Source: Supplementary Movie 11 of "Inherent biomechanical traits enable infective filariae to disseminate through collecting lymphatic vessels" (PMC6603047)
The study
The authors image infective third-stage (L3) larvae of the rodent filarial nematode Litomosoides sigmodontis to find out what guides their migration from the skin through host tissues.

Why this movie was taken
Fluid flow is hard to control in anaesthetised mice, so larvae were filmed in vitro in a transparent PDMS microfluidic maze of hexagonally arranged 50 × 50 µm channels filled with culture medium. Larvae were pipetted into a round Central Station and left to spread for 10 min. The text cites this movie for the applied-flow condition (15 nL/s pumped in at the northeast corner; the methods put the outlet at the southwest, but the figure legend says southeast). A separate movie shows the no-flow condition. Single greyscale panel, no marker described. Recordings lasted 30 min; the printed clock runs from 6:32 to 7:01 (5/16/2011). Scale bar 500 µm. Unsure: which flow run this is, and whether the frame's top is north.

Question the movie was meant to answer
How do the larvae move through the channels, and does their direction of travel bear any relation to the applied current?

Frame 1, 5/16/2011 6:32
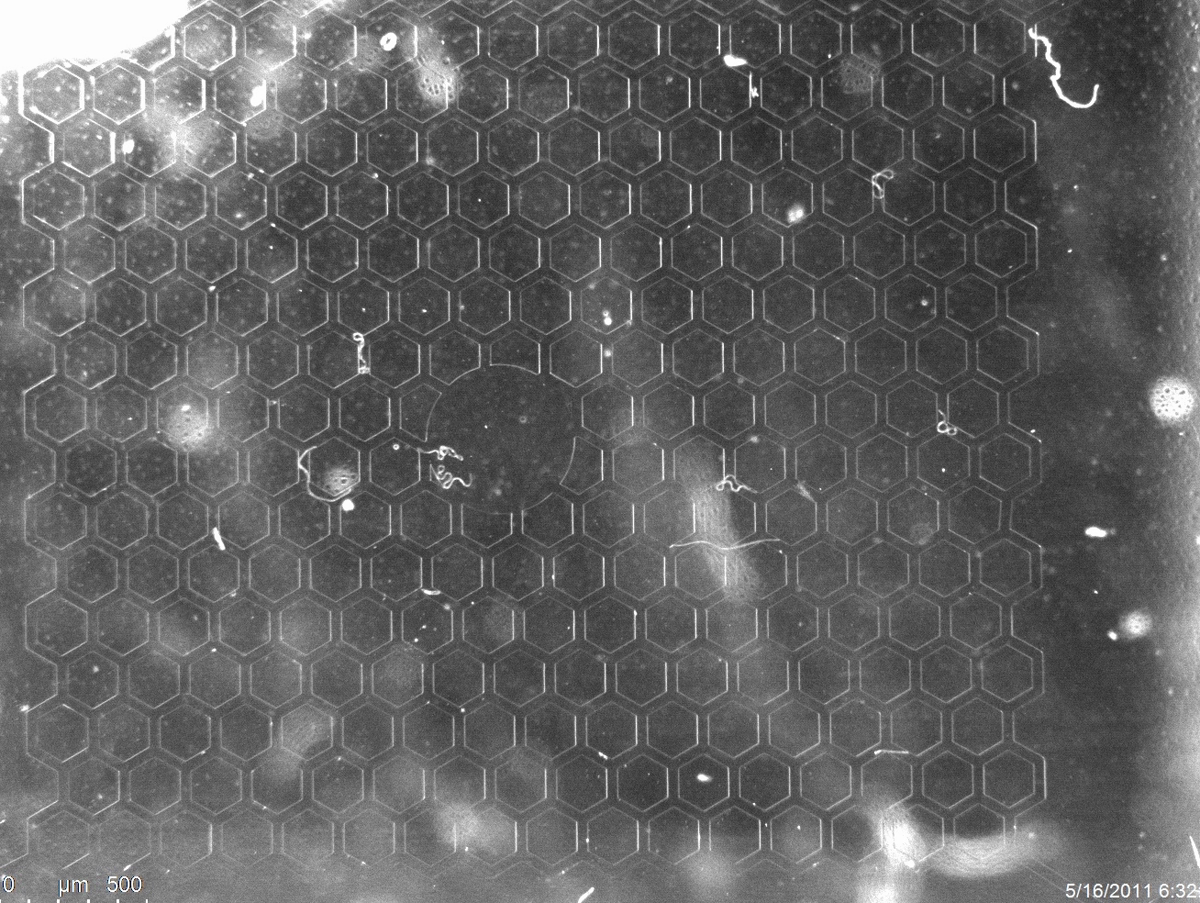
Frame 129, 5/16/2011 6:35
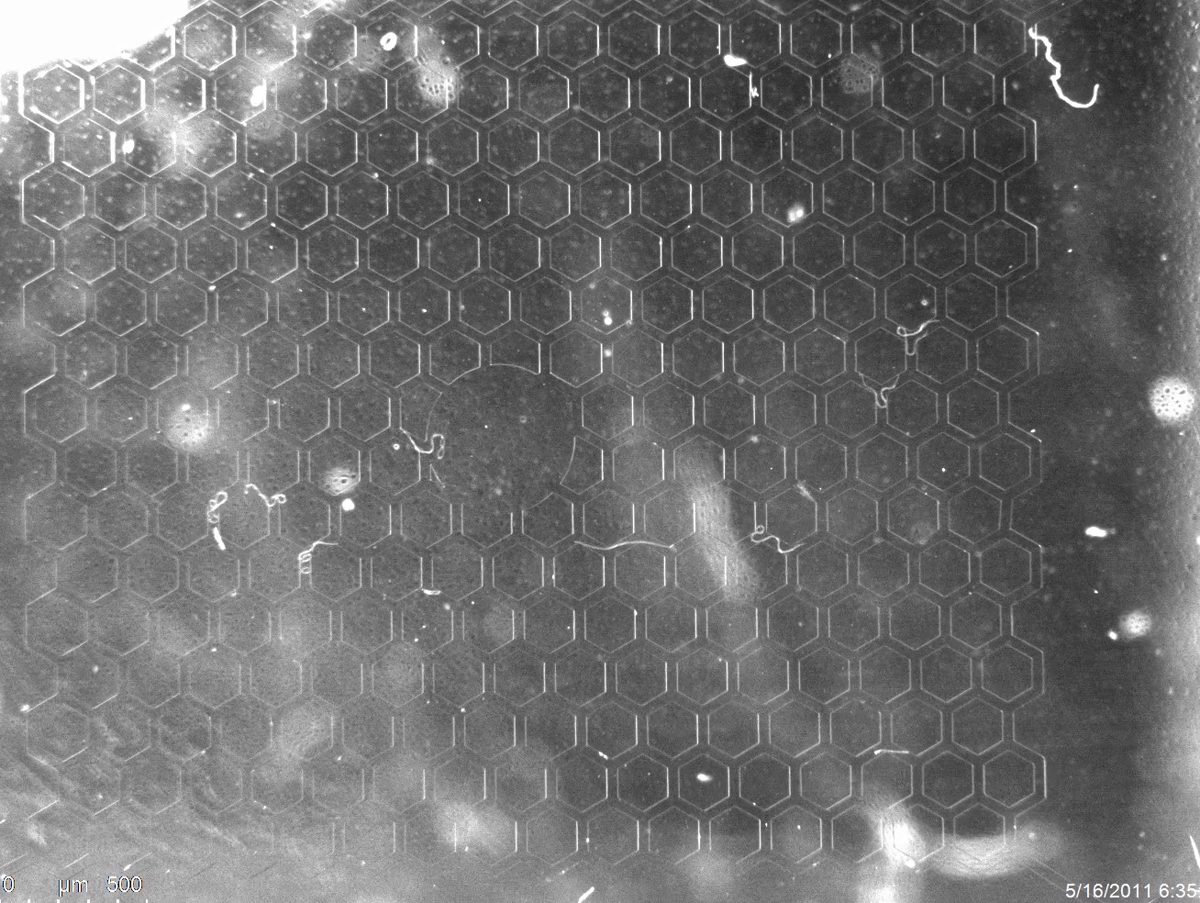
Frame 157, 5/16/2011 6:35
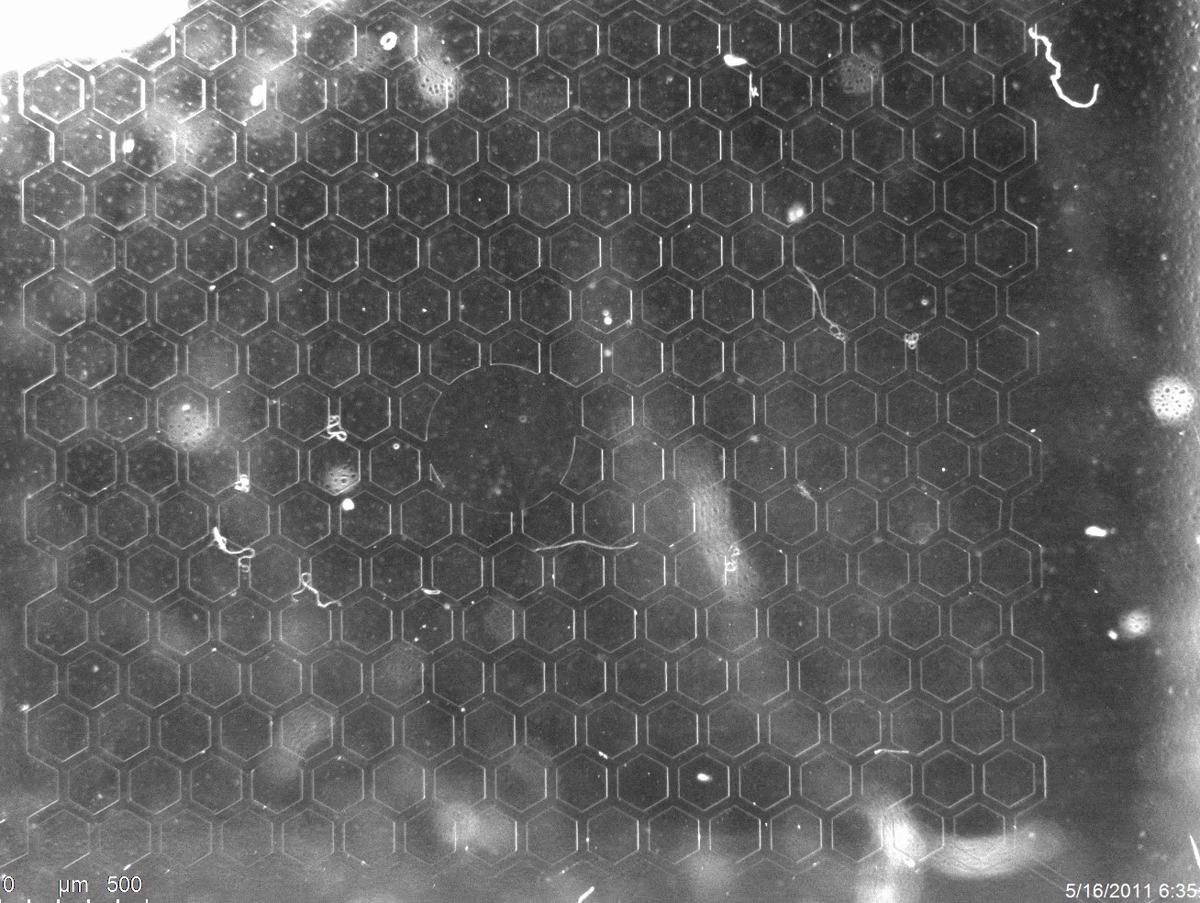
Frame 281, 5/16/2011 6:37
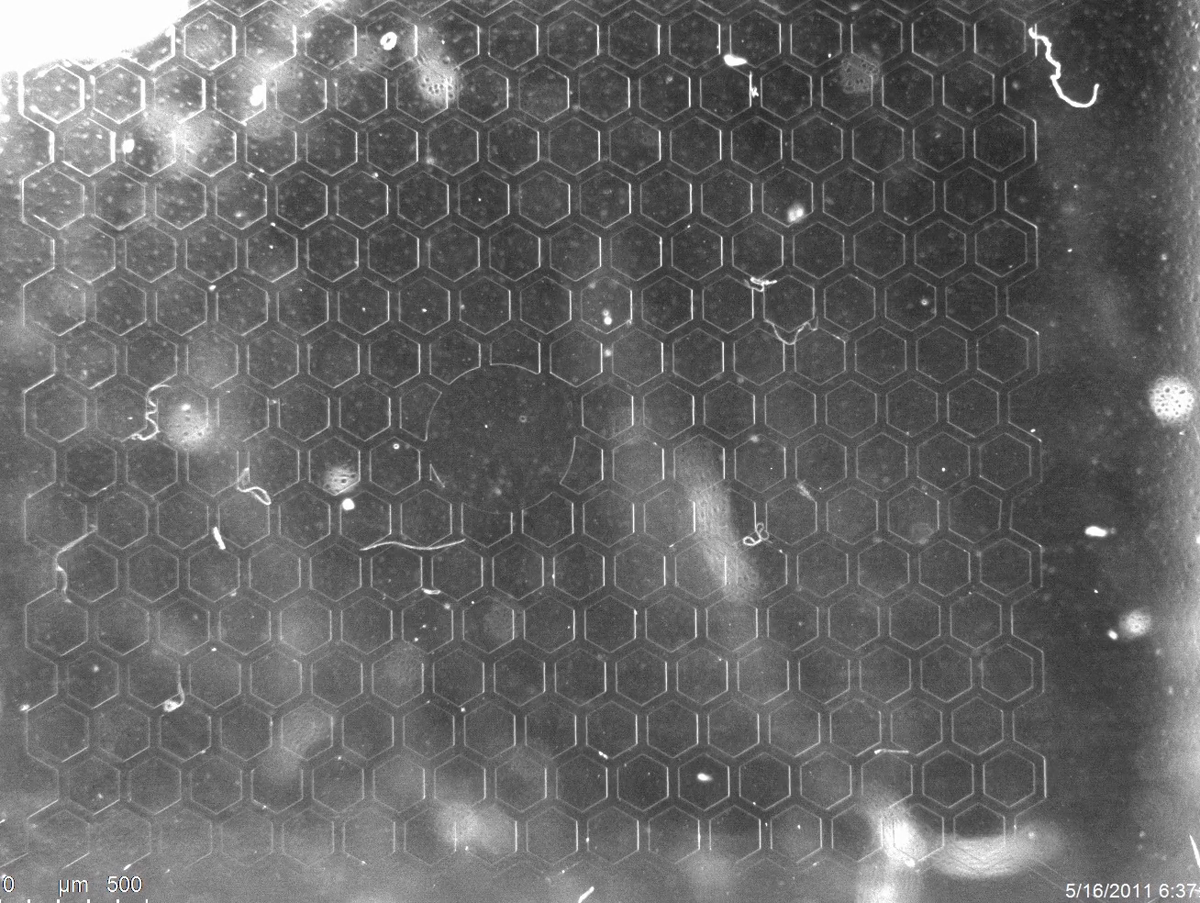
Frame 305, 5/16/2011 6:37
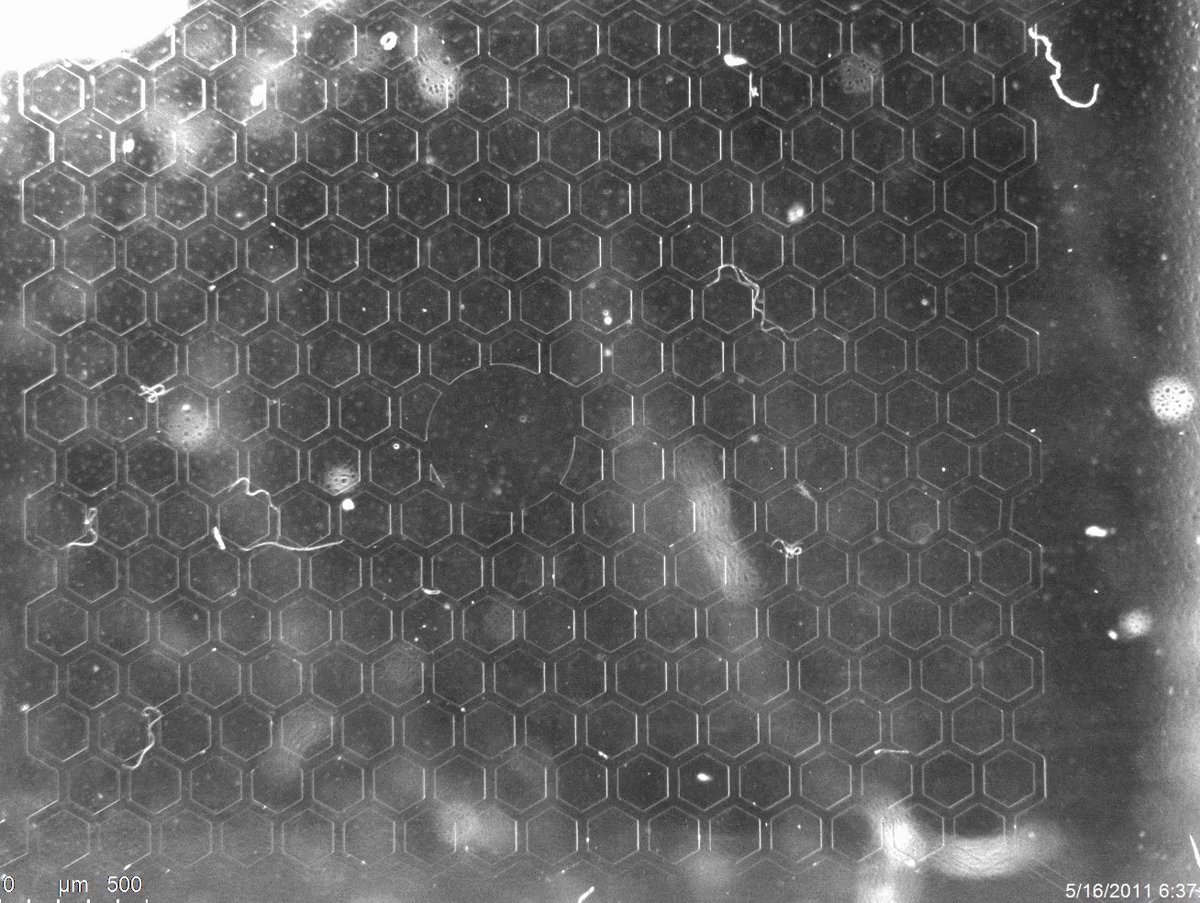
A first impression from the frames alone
Larvae empty one side of the maze although each one keeps reversing. At the start four of eight larvae lie right of Central Station. From about 6:45 no active larva is seen there again, and at the end only the nearly straight larva remains, at the left margin. Individual paths are full of climbs, retreats and a long rightward run, so the one-way outcome emerges from a small bias on a noisy search. The effect might be a ratchet: losing grip costs distance only in the downstream direction, with no need for sensory steering. With few animals and an unconfirmed flow axis, chance or a preferred exit remains possible.

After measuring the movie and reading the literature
Worm larvae drift downstream and can be swept
In a tiny fluid-filled maze, parasitic worm larvae reverse often yet gather at the outlet, and balled-up larvae sometimes jump downstream faster than any balled-up larva moved in still fluid.

Tests that would show the cause could not be run on this movie: swapped ports, dead larvae or beads, and junction choices scored by the head. The ratchet idea therefore stays an inference, and two measurements go against it as the main engine.

The observation holds. Four of eight larvae begin right of Central Station; tracked right-side larvae fall to zero by 12 min, the last entering Central Station at f598-601. Only the straight larva remains at the end. Reversals are frequent: 39% of 15-s steps go downstream and 22% upstream, with a net drift of 1.3 um/s against 0.3 without flow (p=0.011 over track fragments). The single no-flow control keeps larvae on the right and in Central Station.

This outcome is the paper's own. Fig. 4b plots the run and the caption says larvae go to the S-W exit. What stays open is whether larvae navigate or are carried. The paper argues against flushing from equal mean speeds, a measure that rare events hardly change.

I first read several fast moves as downstream slips. Checking upstream candidates and the control corrected this. Extended larvae reach 63 um/s in still fluid, and two upstream moves of about 50-69 um/s are real under flow. Speed alone is not evidence of sweeping. Posture separates the cases better: larvae balled at both ends of a step made 8 downstream and 1 upstream moves above 30 um/s in 309 steps with flow, and none in 320 without. The clearest is a ball carried at 110 um/s towards the outlet. This test was chosen after seeing the data, its events were not all checked by eye, and few larvae contribute.

A second contrast points the same way. The inner open chamber is occupied in 35 of 570 frames with flow, never longer than 24 s, but in 423 of 451 without flow, including one unbroken 1616-s spell. Larvae that cannot push on walls seem to leave the chamber only when fluid moves; whether they are carried or swim was not tested.

Against a ratchet as main cause: drift is alike in coiled and extended larvae, fast moves of other postures go both ways, and the one clear carried ball covers about 0.45 mm against 8.4 mm of slow drift. The slow bias is in how often larvae run downstream (ratio 1.68, CI 1.15-2.49), not clearly in run speed. Sensed choice and passive steering fit equally well.

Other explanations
1. Active current tropism (paper's reading). For: bias is in run frequency and in all posture classes. Against: no sensory test; balled larvae move downstream without visible crawling. About 0.4 as main driver.
2. Passive steering or carriage, including a ratchet. For: balls 8 down, 1 up v 0 of 320; chamber stay 24 s v 1616 s at most. Against: no posture dependence of 15-s drift, though fast jumps end tracks and are censored there; few events. About 0.45 as main driver, with the overt ratchet alone about 0.1.
3. Uniform slow carriage at 15 nL/min (modelled 4 um/s mid-chip, 12 um/s near outlet). Against: drift slope only 0.26 of that and one ball at 110 um/s. About 0.1.
4. Chance or preferred exit. Against: control does not empty. About 0.1 or less.
5. Missed larvae at right. Against: larvae are followed leaving.

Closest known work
PMC6603047 (source, opened): same run and same downstream outcome, called current tropism; leaves reversals and balled-larva jumps unanalysed. Nearest other papers opened: PMC8511139 (passages): magnetotactic bacteria directed upstream swim up, are trapped, or are advected downstream, with stochastic catch-and-release; same competition of motility and flow, but bacteria trapped by vortices, not worms. PMC4804285 (passages): human sperm rheotaxis is passive; same active-or-passive question, but upstream. PMC6978462 (abstract only): L. sigmodontis larvae reach lymph nodes via lymphatics; no flow assay. Left as new: the posture-linked downstream jumps and short chamber stays, from one flow run. No nematode channel-flow paper with this found; search covers titles and abstracts only.

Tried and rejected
My earlier claim that all eye-checked fast moves are downstream: wrong, because I had checked mainly downstream candidates; two upstream moves are real. Calling the 47-82 um/s moves slips on speed alone: dropped, since extended larvae reach 63 um/s without flow. The f121-124 and f919 candidates: not used, the larva merges with a bright spot. The uncurated <80 um, >45 um/s count (11 v 3; 1 v 3): replaced by the both-ends-balled test, chosen after seeing the data. Posture dependence of 15-s drift: none. Side occupancy alone: weak, detections on the control's right also fall although larvae are still there by eye. Tracer debris: not attempted, only every third frame decoded. Supplementary Information: not available.

